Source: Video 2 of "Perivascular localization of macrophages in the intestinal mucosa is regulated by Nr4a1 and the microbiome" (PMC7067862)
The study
The authors use spinning-disc confocal intravital microscopy in anaesthetised mice to examine macrophages of the intestinal lamina propria, where they sit relative to blood vessels, and whether the gut microbiota matters for them and for how bacteria are handled.

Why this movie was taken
It compares the colonic lamina propria of an untreated mouse (left, "Control") with that of an antibiotic-treated mouse (right, "Abx"; antibiotic cocktail in the drinking water from before birth). Live Salmonella typhimurium were injected into the lumen of a tied-off loop of colon, and the wall was cut open and imaged about 6 h later. Red: mCherry-expressing S. typhimurium. Green: GFP in CX3CR1+ cells (Cx3cr1 GFP/+ reporter mice), mainly macrophages. Blue: CD31 antibody, marking blood vessels. Red and green overlapping appears yellow. The white arrow was added by the authors. Scale bar 17 µm (left panel); the printed clock is hard to read, and the frame interval is not stated.

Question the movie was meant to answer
Where are the bacteria relative to the CX3CR1+ cells and the vessels in each condition, and what, if anything, do they do over time?

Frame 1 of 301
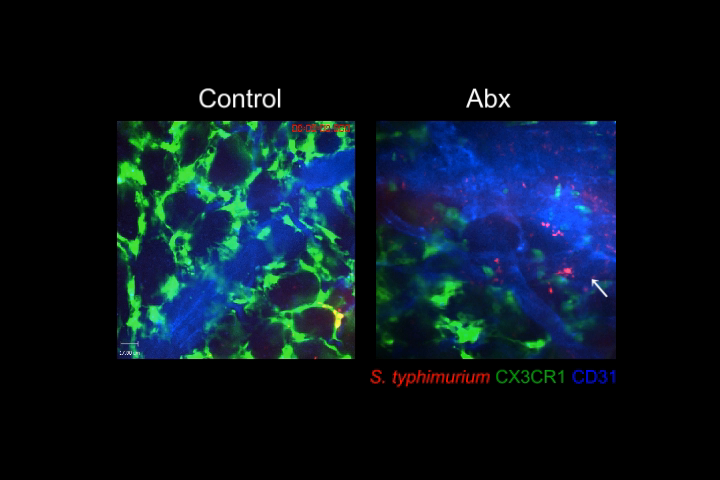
The colonic lamina propria packs resident macrophages, capillaries and venules into the connective tissue between the crypts, a single epithelial layer away from dense luminal bacteria. CX3CR1+ macrophages normally take up and kill microbes that cross that layer, and many lie against vessels, where they could stop bacteria from reaching the blood. In adult colon this population is largely renewed from blood monocytes, and work elsewhere shows that the microbiota supports this supply. The experiment asks whether lifelong loss of the microbiota weakens the barrier once Salmonella invades.

About 6 h after infection, the control macrophages form a nearly continuous branched network around dark ovals, probably crypts, and along the CD31+ vessels. Bacterial mCherry is scarce and concentrated in one GFP+ process beside a crypt, consistent with captured bacteria, though overlap alone cannot prove they are inside or dead.

In the antibiotic-treated mouse, GFP+ cells are sparser and patchy, many of them rounded with few processes, although a hazier or different focal depth may exaggerate this. Salmonella lies scattered and in small clusters, mostly separate from GFP+ cells and close to or overlapping CD31+ vessels. Bacteria have therefore probably entered the tissue without being captured; whether they are moving, or inside vessels, one frame cannot show.

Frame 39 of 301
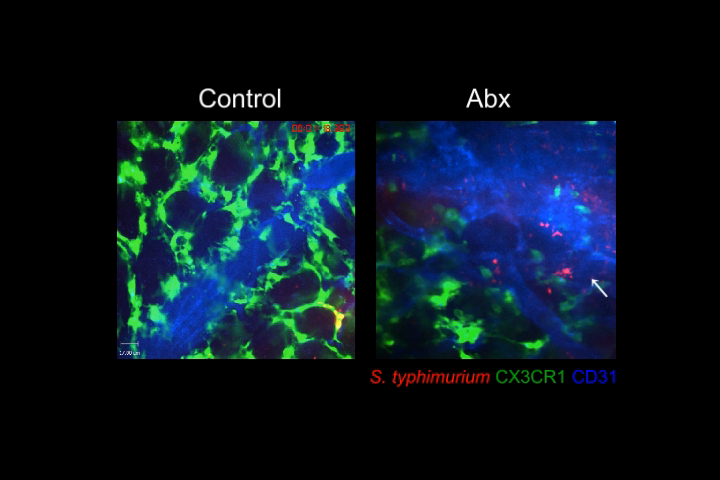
Over about 76 seconds by the printed clock, the control macrophages hold their ground. Their bodies and main branches keep the same places around the presumed crypts and along the vessels, as expected of resident cells that survey from fixed positions. The bacterial signal stays in the same GFP+ process beside a crypt, which strengthens the case for capture, although bacteria stuck to the cell surface would also stay put.

In the antibiotic-treated mouse, Salmonella is just as stationary, assuming the clock on the control panel also applies here. The larger clusters remain in place, including the one near the arrow, which only changes slightly in outline, and about nine in ten of the fainter mCherry spots over and beside the CD31-rich region can be found again in the same places. Free swimming or transport by flow would have scattered them, so most of these bacteria are probably adherent, confined by tissue or held inside cells that lack GFP, such as neutrophils, which this movie does not label. No GFP+ cell visibly moves in to engulf the clusters.

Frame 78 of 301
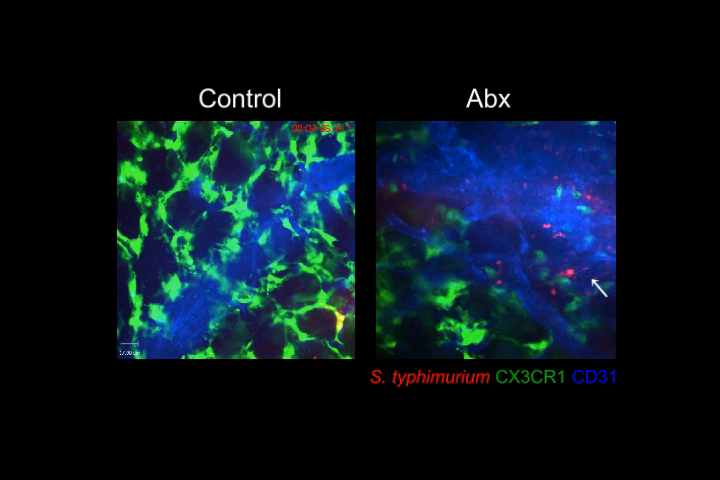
Salmonella in the antibiotic-treated colon remains largely anchored while the tissue around it moves, but one small mCherry-bearing object newly arrives. Over roughly another 78 seconds by the clock, the larger clusters shift slightly in the same direction as the neighbouring GFP+ cells and keep their spacing, and most fainter spots also keep their places. Bacteria swimming freely or carried by blood would not keep step with the tissue, so these are probably adherent, trapped in the matrix or inside unlabelled cells. About 50 seconds into the interval, a slim rod of mCherry appears between two successive images beside the arrowed cluster, lying roughly along a line that leads away from it, and then stays there. The rest of the field does not change at that moment, which argues against a focal jump. It is probably one or a few bacteria that moved into view and then lodged; whether they swam or came along a small vessel cannot be told. No GFP+ cell closes on a cluster.

The control macrophages barely change until the end of the interval, when several crypt-side processes alter together and a mCherry speck within a crypt outline fades. That simultaneity suggests gut movement carrying tissue through the focal plane. The bacterial signal persists in the same GFP+ process throughout, further supporting stable capture, though not killing.

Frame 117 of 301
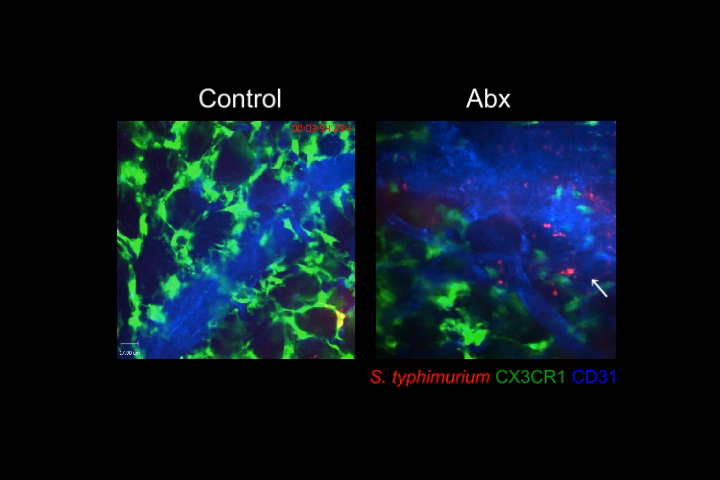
The control tissue is probably drifting slowly through the focal plane while its macrophages stay in place. Over about 78 seconds by the clock, the broad CD31+ vessel becomes more continuous between the GFP+ cells, while crypt outlines and the processes beside them change gradually together. Macrophages extending their arms independently would not be expected to alter in step with the vessel. The mCherry-rich GFP+ process keeps its signal through this shift, so the bacteria still appear held there. Faint mCherry also shows just outside that process, so capture may not be complete, though this could be out-of-focus signal.

In the antibiotic-treated colon, the Salmonella clusters keep their positions and spacing, but the slim mCherry rod beside the arrowed cluster disappears between two successive images, after lying still for nearly a minute if the control clock applies. Its larger neighbour does not dim or shift at that moment, so this rod probably moved away or out of the plane by itself. A motile bacterium that paused, or one briefly lodged in a small vessel, would behave like this; the frames do not decide between them. Neighbouring GFP+ cells neither approach nor wrap the cluster. Nearly four minutes without visible engulfment is consistent with poor capture here, but too short to show that these macrophages cannot take up bacteria.

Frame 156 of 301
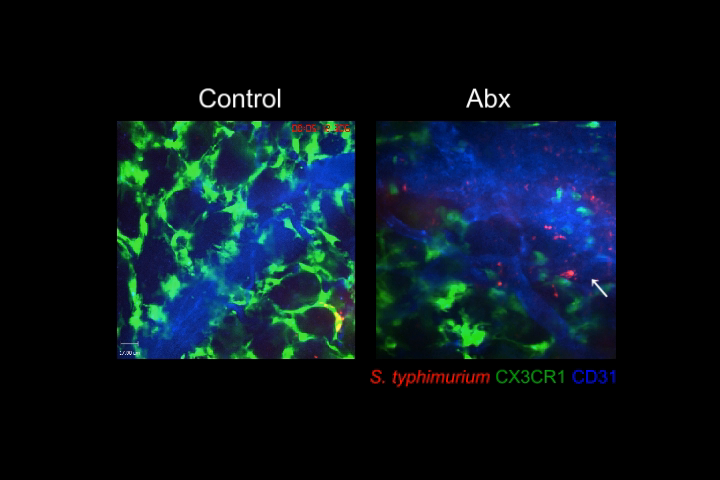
The control tissue keeps drifting through the focal plane, and the deeper or shallower layer now in view shows how closely its macrophages sit to capillaries. Over roughly 78 seconds by the clock, a thin CD31+ capillary gradually comes into view between GFP+ cells beside the broad vessel, while the GFP+ rim around a neighbouring crypt becomes more complete. A vessel cannot form that fast, so this is existing anatomy entering focus. The mCherry-rich process holds its place, but its signal now looks more broken into spots, with faint specks just outside it. Those spots could be separate bacteria or bacteria-filled compartments; the specks suggest that some Salmonella remain uncaptured.

In the antibiotic-treated colon, the main Salmonella clusters stay put and uncovered by GFP+ cells. The arrowed cluster keeps nearly the same size and elongation, so its bacteria are neither spreading nor gathering. CD31 signal dims across the whole field without the vessels blurring, which is probably bleaching of the antibody label rather than loss of vessels or a change of depth. No bacterium visibly enters a vessel.

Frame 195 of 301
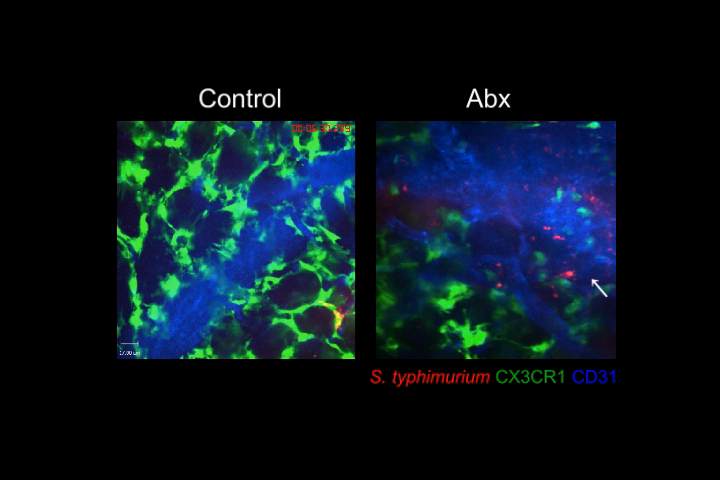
The Salmonella in the control begins to lose its close overlap with the macrophage. From about 5:50 on the clock, the GFP that coincides with the mCherry falls by roughly a sixth, while the mCherry itself keeps its strength and nearby GFP+ processes stay equally bright. The signal separates further into spots, some now clear of GFP along the outer edge and at the lower end of the process. These may be bacteria in an unlabelled neighbour, on the cell surface or in a macrophage that is losing its cytoplasm. The tissue is still drifting through focus: over roughly 78 seconds the thin CD31+ capillary beside the broad vessel fades again, and the small arched vessel near it loses definition, whereas nearby GFP+ bodies and the crypt rims stay put. A depth change could therefore also produce the separation, and it cannot be read as killing or escape.

In the antibiotic-treated colon, the arrowed cluster keeps its size, outline and place, which argues against both dispersal and active gathering. The other main clusters also hold position, still without visible engulfment by GFP+ cells.

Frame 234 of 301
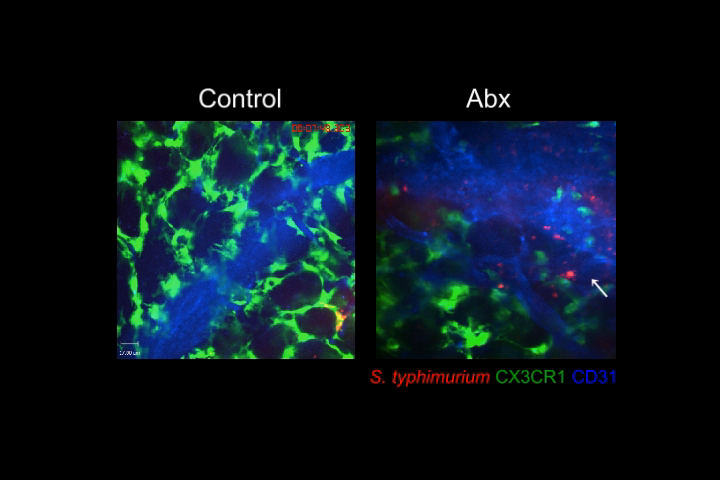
The control Salmonella continues to separate from macrophage GFP, although the macrophage network itself holds still. Over about 78 seconds by the clock, mCherry in the crypt-side process stays as strong as before, but only about half of it now coincides with bright GFP, against three quarters at the start of the movie, and it extends along the outer edge of the process. The GFP+ bodies and main processes around the presumed crypts and along the broad CD31+ vessel do not migrate or dim with it, so the change is local. It may be bacteria in or next to an unlabelled cell coming into view, since a short CD31+ segment nearby also becomes clearer with the slow focal drift, or a real loss of cytoplasm around the bacteria. mCherry can outlive the bacterium, so the signal says nothing about killing.

In the antibiotic-treated colon, the arrowed Salmonella cluster stays compact and becomes slightly rounder toward the end, and other clusters near the CD31+ region also keep their places. Nearby GFP+ cells still do not extend toward them. The bacteria therefore appear retained in the tissue, probably by adhesion, matrix or unlabelled cells, without visible capture by CX3CR1+ macrophages or entry into a vessel.

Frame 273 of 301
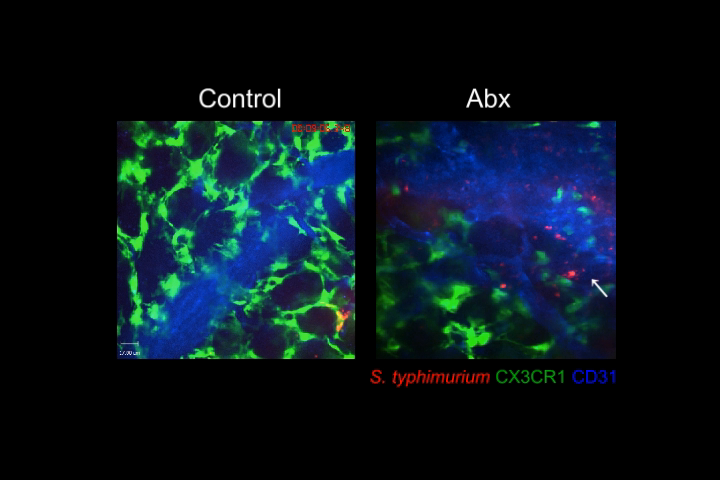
The clusters in the antibiotic-treated colon stay retained, but a small mCherry dot separates from the arrowed one. Over another 78 seconds or so by the clock, the arrowed cluster and its neighbours shift only slightly, together with nearby GFP+ cells, as expected of bacteria anchored in moving tissue. About halfway through, a faint extension forms on the cluster's edge, on the side where the slim rod had lain earlier; within two images it is a distinct dot about one cluster length from the cluster's centre, where it pauses. A bacterium leaving the group, or one passing through the plane beside it, would both give this. A GFP+ body lies immediately beside the cluster, yet most of the mCherry stays outside it and no process visibly wraps the bacteria. Distance alone therefore may not explain the lack of visible capture; poor recognition or uptake is possible, as is a difference in depth. The small cluster beside the branching vessel brightens together with the GFP+ cell next to it while a neighbouring spot fades, which fits a local shift in focus.

In the control, the macrophage network again stays put. mCherry in the crypt-side process keeps its strength but overlaps GFP still less and projects outward from it, so part of this bacterial load now appears beside the macrophage or in an unlabelled cell.

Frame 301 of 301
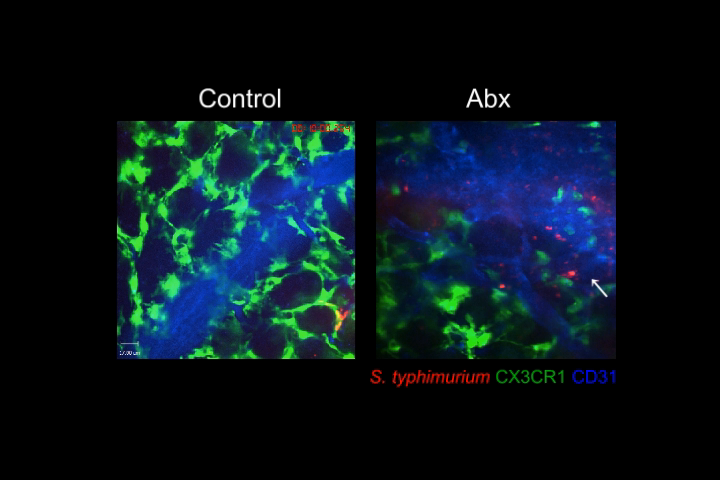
In the antibiotic-treated colon, one small bacterial signal appears to travel while the rest stay anchored. Over the last 54 seconds or so of a ten-minute recording, the mCherry dot beside the arrowed cluster pauses, then in a single later image lies about half as far again from the cluster, in much the same direction, and is then gone. The surrounding tissue does not jump with it, so this is probably one bacterium or a tiny group moving away, although two separate bacteria could give the same sequence. No vessel is resolved along its path, so swimming through tissue and passage along a small vessel both remain possible. The arrowed Salmonella and neighbouring clusters stay in place without visible wrapping by GFP+ cells, and the cluster beside the branching vessel dims slightly, supporting focus as the cause of its earlier brightening.

In the control, the macrophages keep their network, and mCherry remains in and beside the crypt-side process, with its reduced GFP overlap now steady. A short CD31+ segment below the broad vessel sharpens and a small CD31+ spot emerges near the bacteria-rich process, which fits existing capillaries drifting into focus.

The movie therefore shows mostly stable distributions: bacteria mainly associated with one macrophage process in the control, and scattered largely apart from macrophages near vessels after antibiotics, with rare single movements there. Weaker macrophage containment probably contributes, but one field per condition cannot show whether fewer macrophages, poorer uptake or greater bacterial entry is responsible, nor prove passage into blood.

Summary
In the colonic lamina propria, macrophages lie between crypts and blood vessels, where they can take up bacteria that cross the epithelium. About 6 h after luminal infection, the control CX3CR1+ macrophages form a branched network around presumed crypts and along CD31+ vessels. From about 0:02 to 10:00 on the clock printed over the control, their bodies stay put. Most visible Salmonella remains in and beside one crypt-side GFP+ process, but from about 5:50 its mCherry overlaps GFP less and less, while the mCherry and neighbouring GFP stay bright. Capillaries that appear and fade around the same time indicate tissue drifting through focus. In the antibiotic-treated mouse, GFP+ cells are patchier and less branched, while Salmonella is scattered in small clusters near vessels. The clusters shift only with the neighbouring cells, and most faint spots also stay in place, so these bacteria are probably anchored in tissue or held by unlabelled cells. The exceptions lie beside the arrowed cluster: a slim mCherry rod appears at frame 64 and is gone by frame 94, and a dot separates from the cluster's edge around frame 256, lies farther off at frame 280 and is gone by frame 286. No engulfment or vessel entry is visible.

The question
The movie answers this partly. For location, it is fairly clear: in the control, about 95% of the mCherry area overlaps bright GFP at the start and about three quarters at the end, nearly all at one macrophage process beside a crypt (frames 1, 156 and 301), whereas after antibiotics almost none overlaps bright GFP and most lies near or over CD31+ regions (frames 1, 156 and 301). The panels differ in haze and brightness, so these shares are approximate. Over time, both arrangements persist for the length of the movie. The main clusters neither travel nor become wrapped by macrophages. One or two small mCherry objects do come and go near the arrowed cluster, along a similar direction, which suggests that single bacteria can still move there. The movie does not show whether bacteria are inside cells, alive or inside vessels, and one field per condition cannot establish cause.

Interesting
First, Salmonella clusters after antibiotics keep their places without GFP+ hosts, yet a rod and later a dot appear and vanish beside one of them, close to where the authors' arrow points. The cluster may sit in a neutrophil, a macrophage lacking CX3CR1 or matrix and occasionally release bacteria, or bacteria may pass along a small vessel beside it. That the objects come and go is clear; that the dot left the cluster is moderately likely. Faster three-dimensional imaging with labelled plasma and Ly6G would separate these.

Second, the control's bacteria-rich process loses mCherry–GFP overlap between frames 156 and 273. Bacteria could be leaving, the macrophage could be losing cytoplasm as it dies, or an adjacent cell could be entering focus. The loss is clear and local, but confidence in a biological cause is low, given the drift. Repeated z-stacks with a death dye and a bacterial viability reporter would test it. The macrophage's fate matters, because in mouse small intestine Salmonella-carrying CX3CR1+ macrophages were reported to enter the blood themselves (PMC11021425).

Third, some GFP+ cells in the antibiotic-treated tissue sit among bacteria near CD31+ signal, yet most mCherry stays separate. Poor uptake, as well as low cell number, could therefore matter; confidence is moderate to low because depth may differ. Vessels may contribute too: in the paper's companion movie, labelled albumin stays largely within vessels in the control but spreads through the tissue after antibiotics. Uptake assays with equal numbers of sorted macrophages, plus volumetric distance measurements across mice, would test the first idea.

